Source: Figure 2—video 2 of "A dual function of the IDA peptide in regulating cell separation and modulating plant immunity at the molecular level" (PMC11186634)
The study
The authors study IDA, a small secreted plant peptide that acts through the receptor kinases HAE and HSL2 in floral organ shedding. They apply synthetic peptides to roots and flowers and record cytosolic calcium and other responses.

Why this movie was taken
By its caption, it is the control peptide recording for the floral abscission zone, the region where floral organs detach. A position 6 flower expressing the cytosolic calcium sensor R-GECO1 is filmed in medium, then given 1 µM IDAΔN69 (IDA lacking its last asparagine), and finally 1 mM ATP as a check on the sensor. Single panel, pseudocolour: dark blue is low signal, through cyan and yellow to red for high; the caption calls it normalised fluorescence (∆F/F). Numbered boxes 1–5, seen in the first frame, are probably measurement regions. The printed clock (min:s) runs from 00:00 to 41:20, with the current solution named beside it. Frame interval is 5 s in the caption, 10 s in the methods. No scale bar. Only the labels "Medium" and "1mM ATP" were checked; the peptide label was not.

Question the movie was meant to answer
Does the calcium signal change after each addition, and if so when and where?

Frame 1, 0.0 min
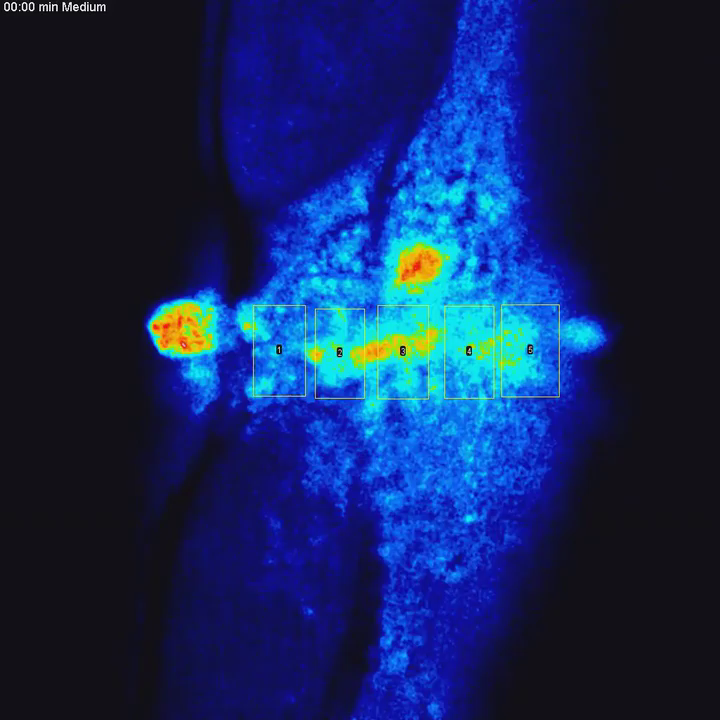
The movie shows the base of an Arabidopsis flower at position 6, where sepals, petals and stamens join the receptacle through thin layers of small cells, the abscission zones. From other work, these cells secrete IDA as the flower ages. IDA binds the receptor kinases HAE and HSL2, which recruit SERK co-receptors and activate a MAP kinase cascade that leads to wall-loosening enzymes and organ shedding. The terminal asparagine of IDA helps dock it to the receptor complex, so IDAΔN69 asks whether cells respond to a peptide lacking that contact. ATP, sensed by a separate receptor, will later test whether the cells can still raise calcium and R-GECO1 can report it.

The flower is now in medium alone, so this is its resting state. R-GECO1 is strongest in a band across the organ bases, probably the abscission zone, with its peak near boxes 2–3, a bright patch just beside the band, and a bright rounded protrusion at one flank, perhaps an organ stump or nectary. The neighbouring tissue is dimmer. R-GECO1 is an intensity sensor, so this pattern could reflect more sensor or thicker tissue as much as higher calcium; only changes over time can separate them.

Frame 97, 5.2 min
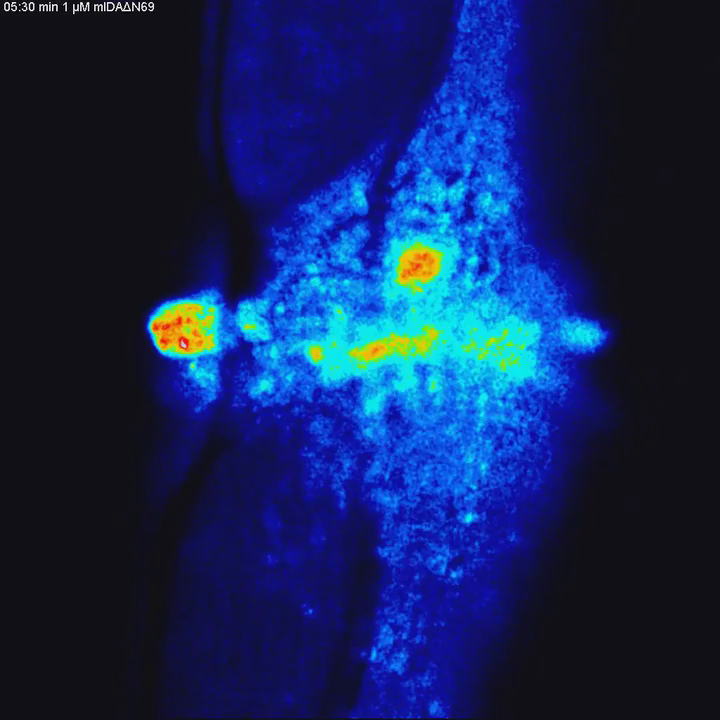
The abscission zone holds a steady resting calcium level through more than four minutes in medium, and the switch to peptide has not visibly disturbed it. The solution label changes between 04:50 and 05:10, so the cells have had at most about 40 s with what reads as IDAΔN69. The band across the organ bases, the patch beside it and the flank protrusion keep the same R-GECO1 pattern, and no wave spreads from any of them. Such stable differences probably reflect sensor amount or tissue thickness more than active calcium signalling. The band and surrounding tissue are slightly dimmer, which could be bleaching.

One small spot in the tissue below the band is raised from about 01:10 and brightens to a peak near 02:40, before the peptide, then falls back by 03:40. The peak builds and fades over several successive images, so it is probably a spontaneous calcium transient in one or a few cells rather than noise.

The lack of response is not yet informative: peptide must diffuse into the tissue, and receptor-triggered calcium rises in other plant systems can lag by minutes.

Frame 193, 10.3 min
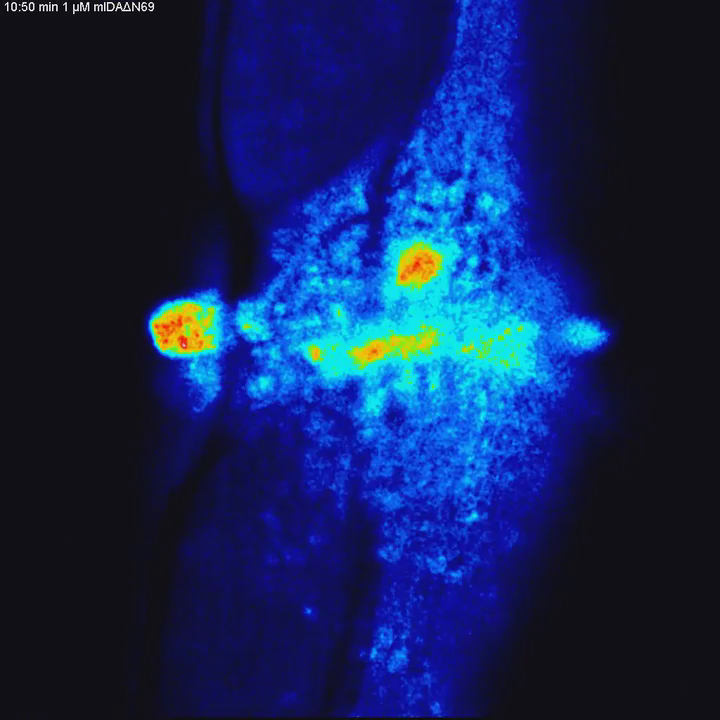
The abscission zone still shows no visible calcium response after nearly 6 min in what reads as IDAΔN69. The band across the organ bases, the patch beside it and the flank protrusion keep their R-GECO1 levels and outlines apart from slow dimming, and no rise spreads into the organ bases. This silence carries more weight than before, since in other plant systems many peptide-triggered calcium rises begin within a few minutes. The simplest reading is that, without its last asparagine, the peptide cannot engage the receptors; in biochemical work it showed no detectable binding to HAE (PMC4848090). Slow penetration or a sensor unable to report a rise remains possible until ATP is given.

A few cells do act on their own. A small group in the receptacle below the band rises by 05:40, about 30 s after the label change, and is back down by about 06:10 without spreading. The timing allows a response to peptide or to the disturbance of adding it, but one confined flash looks more like spontaneous activity. The spot seen before peptide, a little farther down, flashes again near 06:30 and 09:00, each time for 30–40 s, and a small site in the upper organ does so near 10:00. None recruits its neighbours.

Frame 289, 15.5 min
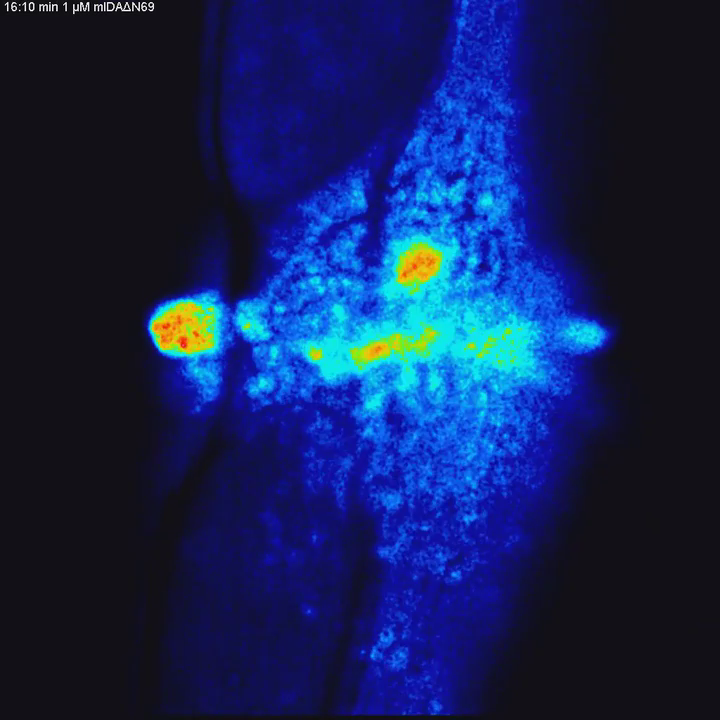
The abscission zone cells stay at their resting calcium level after roughly 10.5 to 11 min in IDAΔN69. R-GECO1 in the band across the organ bases, the patch beside it and the flank protrusion keeps the same pattern, and the band is slightly dimmer, as bleaching would give. No wave starts in these cells or reaches the receptacle. A response delayed only by slow diffusion is now less likely, though not excluded. The silence fits a truncated peptide that cannot bring the receptor and co-receptor together, but the receptors themselves are not seen here and sensor competence is still untested.

The single spot below the band keeps firing: it peaks near 11:10 and more strongly near 13:10–13:20, is back to rest by 14:00, shows a weak, broader rise around 15:00–15:10 and is at rest again by 16:10. Its repeated return to the same place makes a drifting body less likely and favours spontaneous, local calcium activity in one or a few cells. The surrounding tissue stays quiet, so the signal is not passed on.

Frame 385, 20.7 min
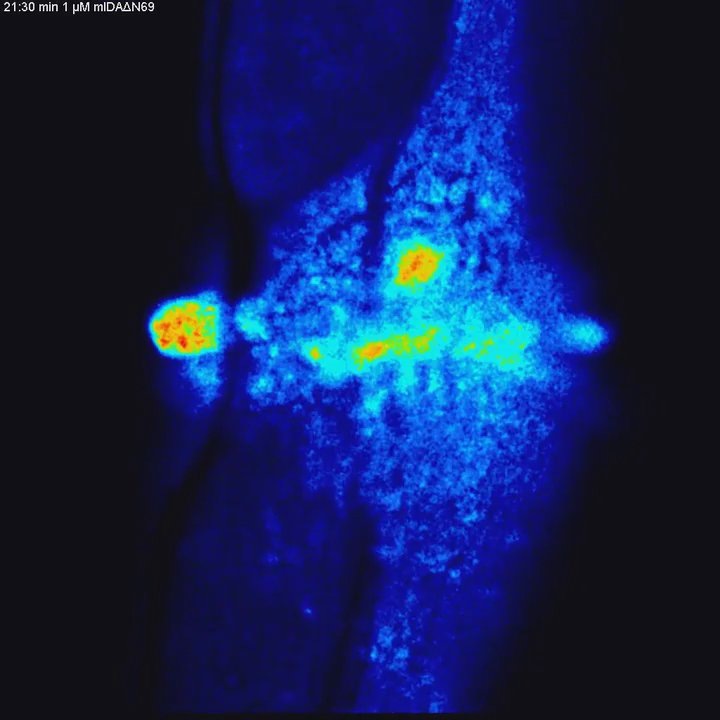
The abscission zone cells remain at rest after 16 to 17 min in IDAΔN69. R-GECO1 in the band across the organ bases, the patch beside it and the flank protrusion keeps its distribution, with the patch and protrusion perhaps a little dimmer, as slow bleaching would give. Neither a transient nor a gradual climb appears, so the truncated peptide shows no sign of a late or sustained calcium response. This still fits weak receptor engagement, but only ATP can show that these cells and the sensor are able to respond.

The spot below the band is faint from 17:00 to 19:40, flashes at 20:30 and is faint again by 21:30, while its neighbours do not change. If it is the same spot as before, its irregular flashes, one of them before the peptide, are probably spontaneous activity confined to one cell. A small bright body moving in and out of focus there is still possible.

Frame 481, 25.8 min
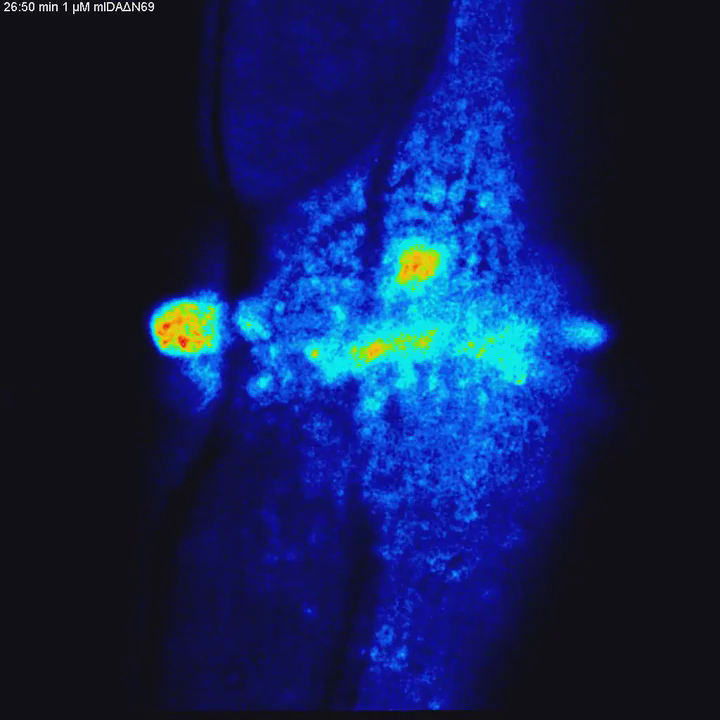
Most of the abscission zone remains at resting calcium after about 21 to 22 min in IDAΔN69, but at one end of the band a cell switches to a raised level. At the end farthest from the bright flank protrusion, along the edge facing the flickering spot, R-GECO1 steps up between two successive images at about 25:40, holds, and peaks near 26:50. The signal forms a small ring, as expected for the thin cytosol around the vacuole of a single cell. The rest of the band, the patch and the protrusion do not follow.

Such a late start in one cell argues against direct peptide triggering, which should involve many exposed cells at once. Spontaneous activity or mechanical stress in that cell is more likely, though slow peptide entry could also explain it; a focus shift is unlikely because nearby tissue does not change. Whether it spreads or fades will help decide.

The isolated spot fires again near 23:10 and 25:30, still without recruiting its neighbours.

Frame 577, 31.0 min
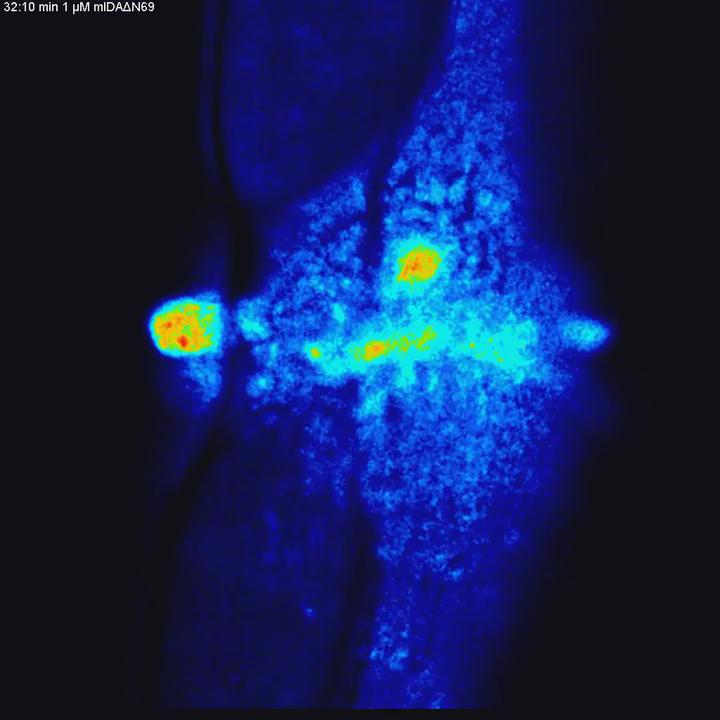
The abscission zone cells are back to near-uniform rest after about 27 min in IDAΔN69. The local rise at the end of the band did not grow: it is gone by 27:20, after lasting about 90 s. From about 30:10 the same small ring-shaped site steps up again, to roughly half the earlier height, and stays there through 32:10, still without recruiting its neighbours. Calcium that rises and clears in one cell, then partly returns, is probably spontaneous or mechanical rather than the start of a tissue response.

The band, the patch beside it and the flank protrusion otherwise hold their pattern through 32:10, so the truncated peptide has triggered neither a wave nor a sustained climb across the tissue. In the tissue below the band, the earlier flickering spot fires at 31:10 and is back to rest by 32:10, again alone. Whether this quiet reflects weak receptor engagement still depends on the ATP test.

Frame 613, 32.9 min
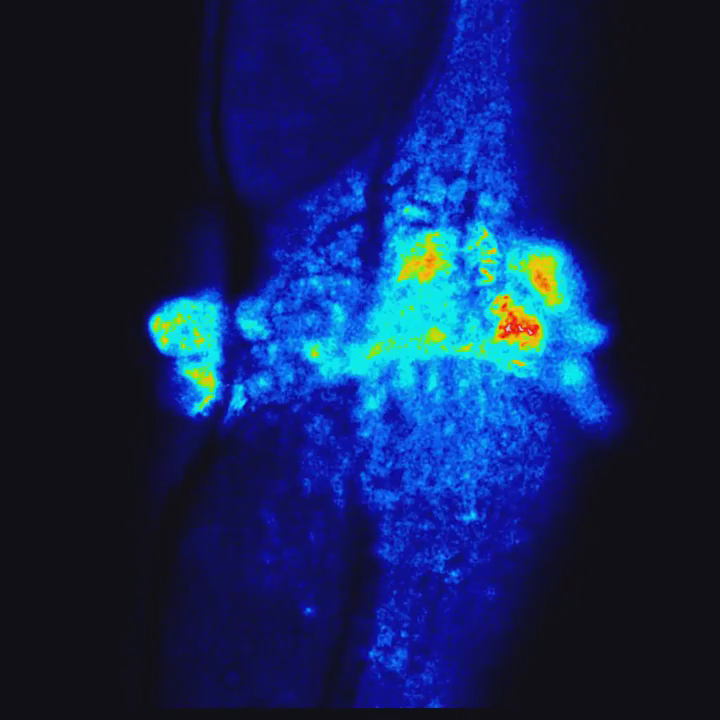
The abscission zone cells have broken their long rest with a fast, strong calcium rise, probably because ATP has just arrived. The peptide label is last shown at 33:20 and then no solution is named, so the addition is inferred, and mechanical stimulation from adding solution could contribute.

R-GECO1 rises first in tissue beside the flank protrusion and, one image later, in a tiny focus at the opposite end of the band. Within about 20 s more, that end becomes the strongest site, neighbouring organ bases light up, and the rise fills the tissue between band and patch. Starting at both outer flanks fits ATP entering from the medium, with cell-to-cell relay possibly helping. In other work, the receptor kinase P2K1/DORN1 senses extracellular ATP and triggers calcium influx (PMC6943698).

Tissue below the band has not joined, and the protrusion dims, perhaps through movement or focus. Cells and sensor can clearly respond, so if this is ATP, the earlier silence more likely reflects the truncated peptide's inactivity.

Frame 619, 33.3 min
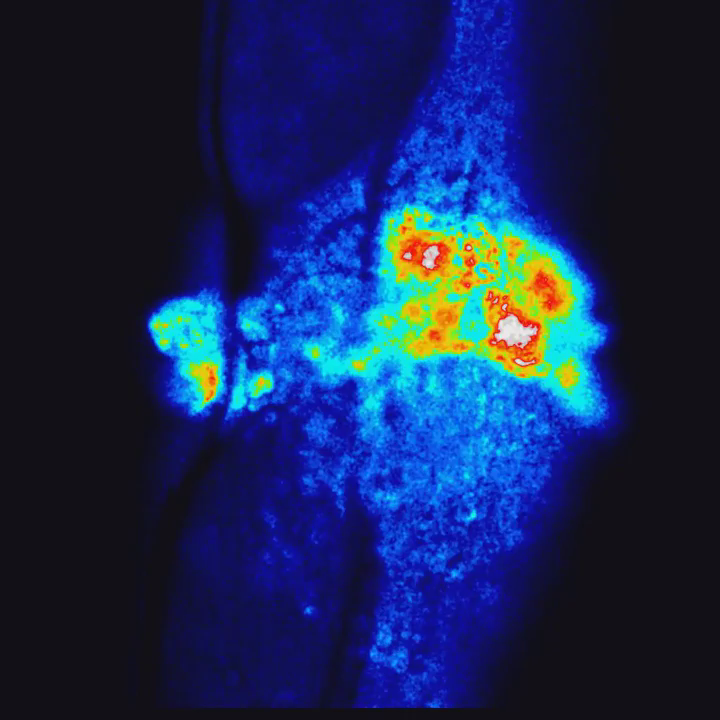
The calcium response is still building, as cells around the active sites join in and none recovers. Over about 20 s, R-GECO1 climbs past the top of the display scale at the end of the band farthest from the flank protrusion, so its peak there cannot be read. A second peak forms in an organ base above the band, and the tissue between them fills in, as do the narrow strip of cells between neighbouring organ bases and a small stump on the outer flank.

The sites grow in place and merge rather than passing a single front along, which fits ATP reaching many cells at once, perhaps with calcium-induced relay locally. Continued influx probably outpaces the pumps that clear calcium.

The response is lopsided: near the protrusion, only its lower part and a small adjacent group of cells rise, while most tissue between there and the patch stays low. Uneven ATP access or receptor abundance could explain this. Tissue below the band brightens only slightly, possibly from scattered light.

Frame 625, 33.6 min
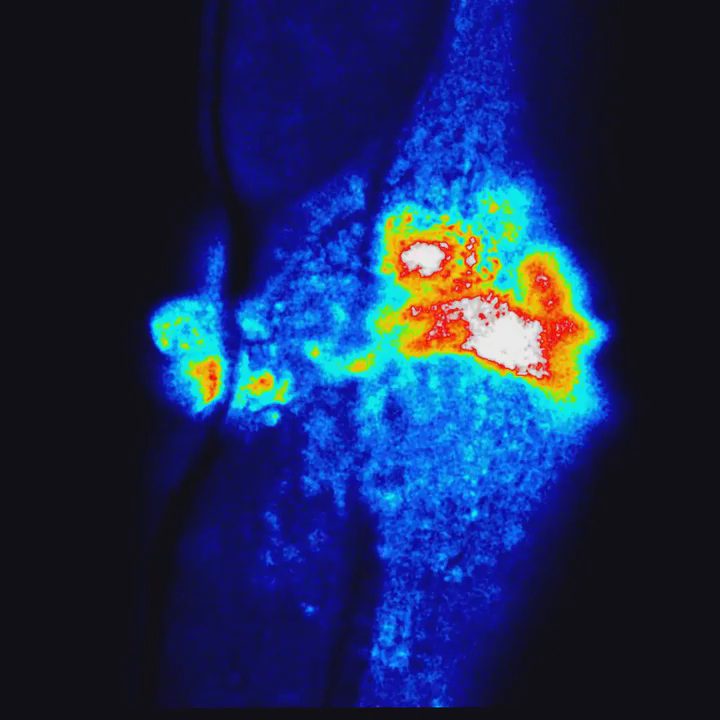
The calcium response is still growing along the abscission zone itself. Over about 20 s, slowly then more abruptly, the off-scale R-GECO1 region at the band's far end extends inward toward the patch and outward to the flank stump, joining sites that were separate. This directional growth suggests cell-to-cell relay, perhaps by calcium-induced calcium release or ROS, alongside ATP reaching each cell; staggered ATP arrival could look similar. It tempers my earlier view that sites simply grow in place.

The first sign of local decline appears in tissue between the two upper organ bases, where R-GECO1 falls as a weaker rise appears just farther up the adjoining organ. This could be calcium spreading distally while pumps clear it behind, but slight tissue movement may contribute.

Near the protrusion, the small adjacent cell group strengthens and gains cells, so this slower flank is also still recruiting. Tissue below the band changes little, so the strong response remains concentrated at the organ bases.

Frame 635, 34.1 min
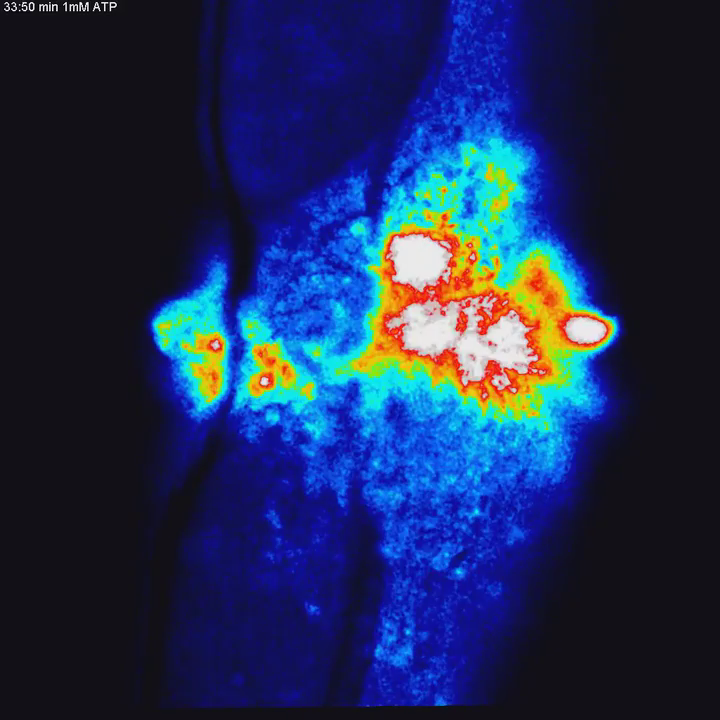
The label now reads 1 mM ATP at 33:30, so this is an ATP response: abscission zone cells are still recruiting neighbours while those that rose early begin to recover. The outer flank stump goes off-scale abruptly at 33:30. The off-scale R-GECO1 region in the band then advances toward the patch by 33:40. By 33:50 its original, outer part has broken up and the adjoining small organ base has dimmed, so calcium pumps there probably now outpace influx. Rise at the front with decline behind resembles a relayed wave, though staggered ATP entry remains possible.

The upper organ base keeps gaining off-scale area, a weaker rise climbs farther up that organ, and a fringe just below the band brightens. The slower flank also strengthens, with small peaks in the protrusion and the adjacent cell group.

Nine unlabelled images fall between printed times 33:20 and 33:30. The labelled images are 10 s apart, so if that spacing held, the clock paused and the rise to this point took well over a minute.

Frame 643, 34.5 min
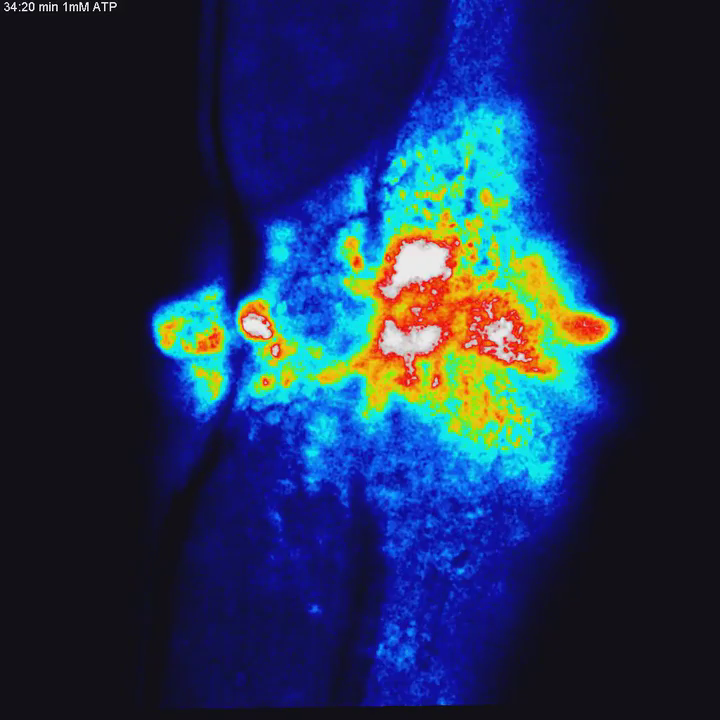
The abscission zone has moved from recruitment to recovery at its core, while the ATP response spreads outward at its edges. In the band, the off-scale R-GECO1 region breaks up and shrinks over 30 s, and the flank stump drops back on scale by 34:20, so pumps into the vacuole, ER and wall space are probably overtaking influx. The upper organ base enlarges slightly until 34:00, then begins to shrink.

Meanwhile the rise advances from the band into the receptacle-side tissue below, and a weaker edge climbs farther up the upper organ as earlier peaks behind it fade. Movement in both directions away from the first sites fits relay between cells, though ATP penetrating progressively could produce the same order.

The flank near the protrusion lags: one compact site beside it goes off-scale only at 34:10 while cells below it weaken. A narrow row of cells along the neighbouring organ's edge also joins, but that organ's centre stays low, suggesting uneven ATP access or responsiveness.

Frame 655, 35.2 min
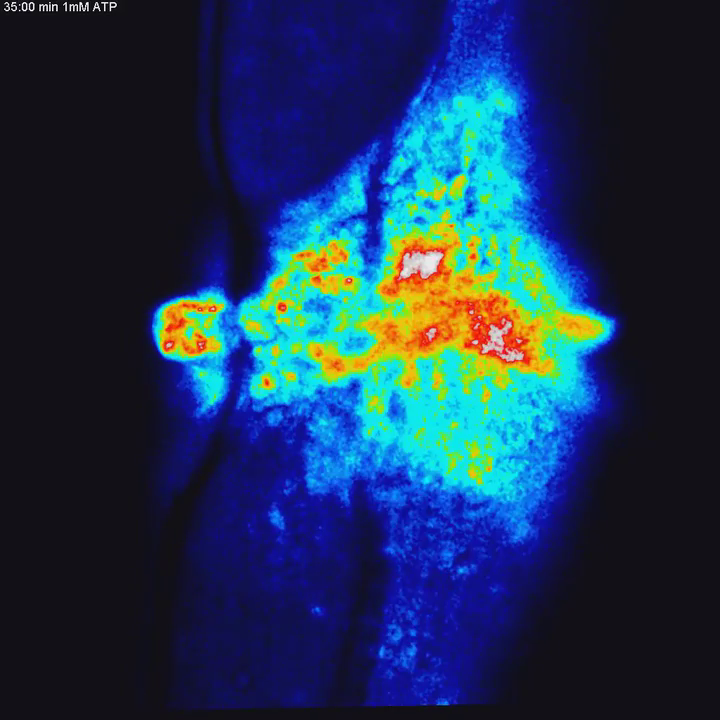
The abscission zone core continues to recover while the ATP response reaches cells that had been spared. The small organ base near the flank protrusion, whose centre was still low at 34:20, fills progressively from its edges. The compact off-scale site beside it weakens by 34:40 as nearby cells rise, and the row along its far edge broadens inward, so by 35:00 only small low pockets remain. These cells were therefore mostly late rather than unresponsive. Filling from both sides suggests relay from cell to cell, though slow ATP entry into deeper cells could look the same.

The protrusion also strengthens, with tiny off-scale points by 35:00. Elsewhere, the band's off-scale region next to the patch nearly disappears, the upper organ base's shrinks steadily, and the flank stump dims, as expected if calcium removal now exceeds influx. The band's outer part declines less, perhaps sustained by continuing ATP-driven entry. In the receptacle, the weak front edges farther down as tissue nearer the band fades, still resembling a wave followed by recovery.

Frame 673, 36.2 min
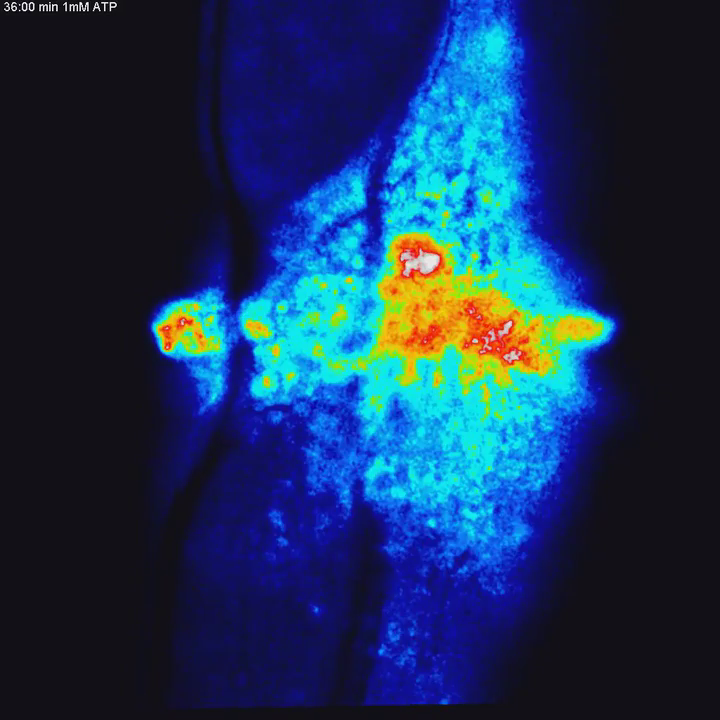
The abscission zone core is settling into a slowly declining, still raised calcium state while the ATP response keeps travelling away from it. In the upper organ, a weak R-GECO1 crest climbs farther over 60 s as tissue behind it fades. In the receptacle the edge moves down by a similar distance, losing its small peaks on the way. A rise that shifts outward and clears behind favours cell-to-cell relay, though a spot on the receptacle's outer side that brightens ahead of this edge by 35:20, then fades by 36:00, suggests ATP may also act directly from the medium.

The small organ base near the protrusion, though recruited late, loses most of its peaks by 35:40, and the protrusion weakens too. The band and upper organ base hold on longer: off-scale area falls by about a third in the organ base and by more than half in the band, but the tissue around both stays strongly raised. Their cells may have more sustained ATP-driven influx or slower clearance, but the band was already bright at rest, so higher sensor level or thicker tissue could contribute.

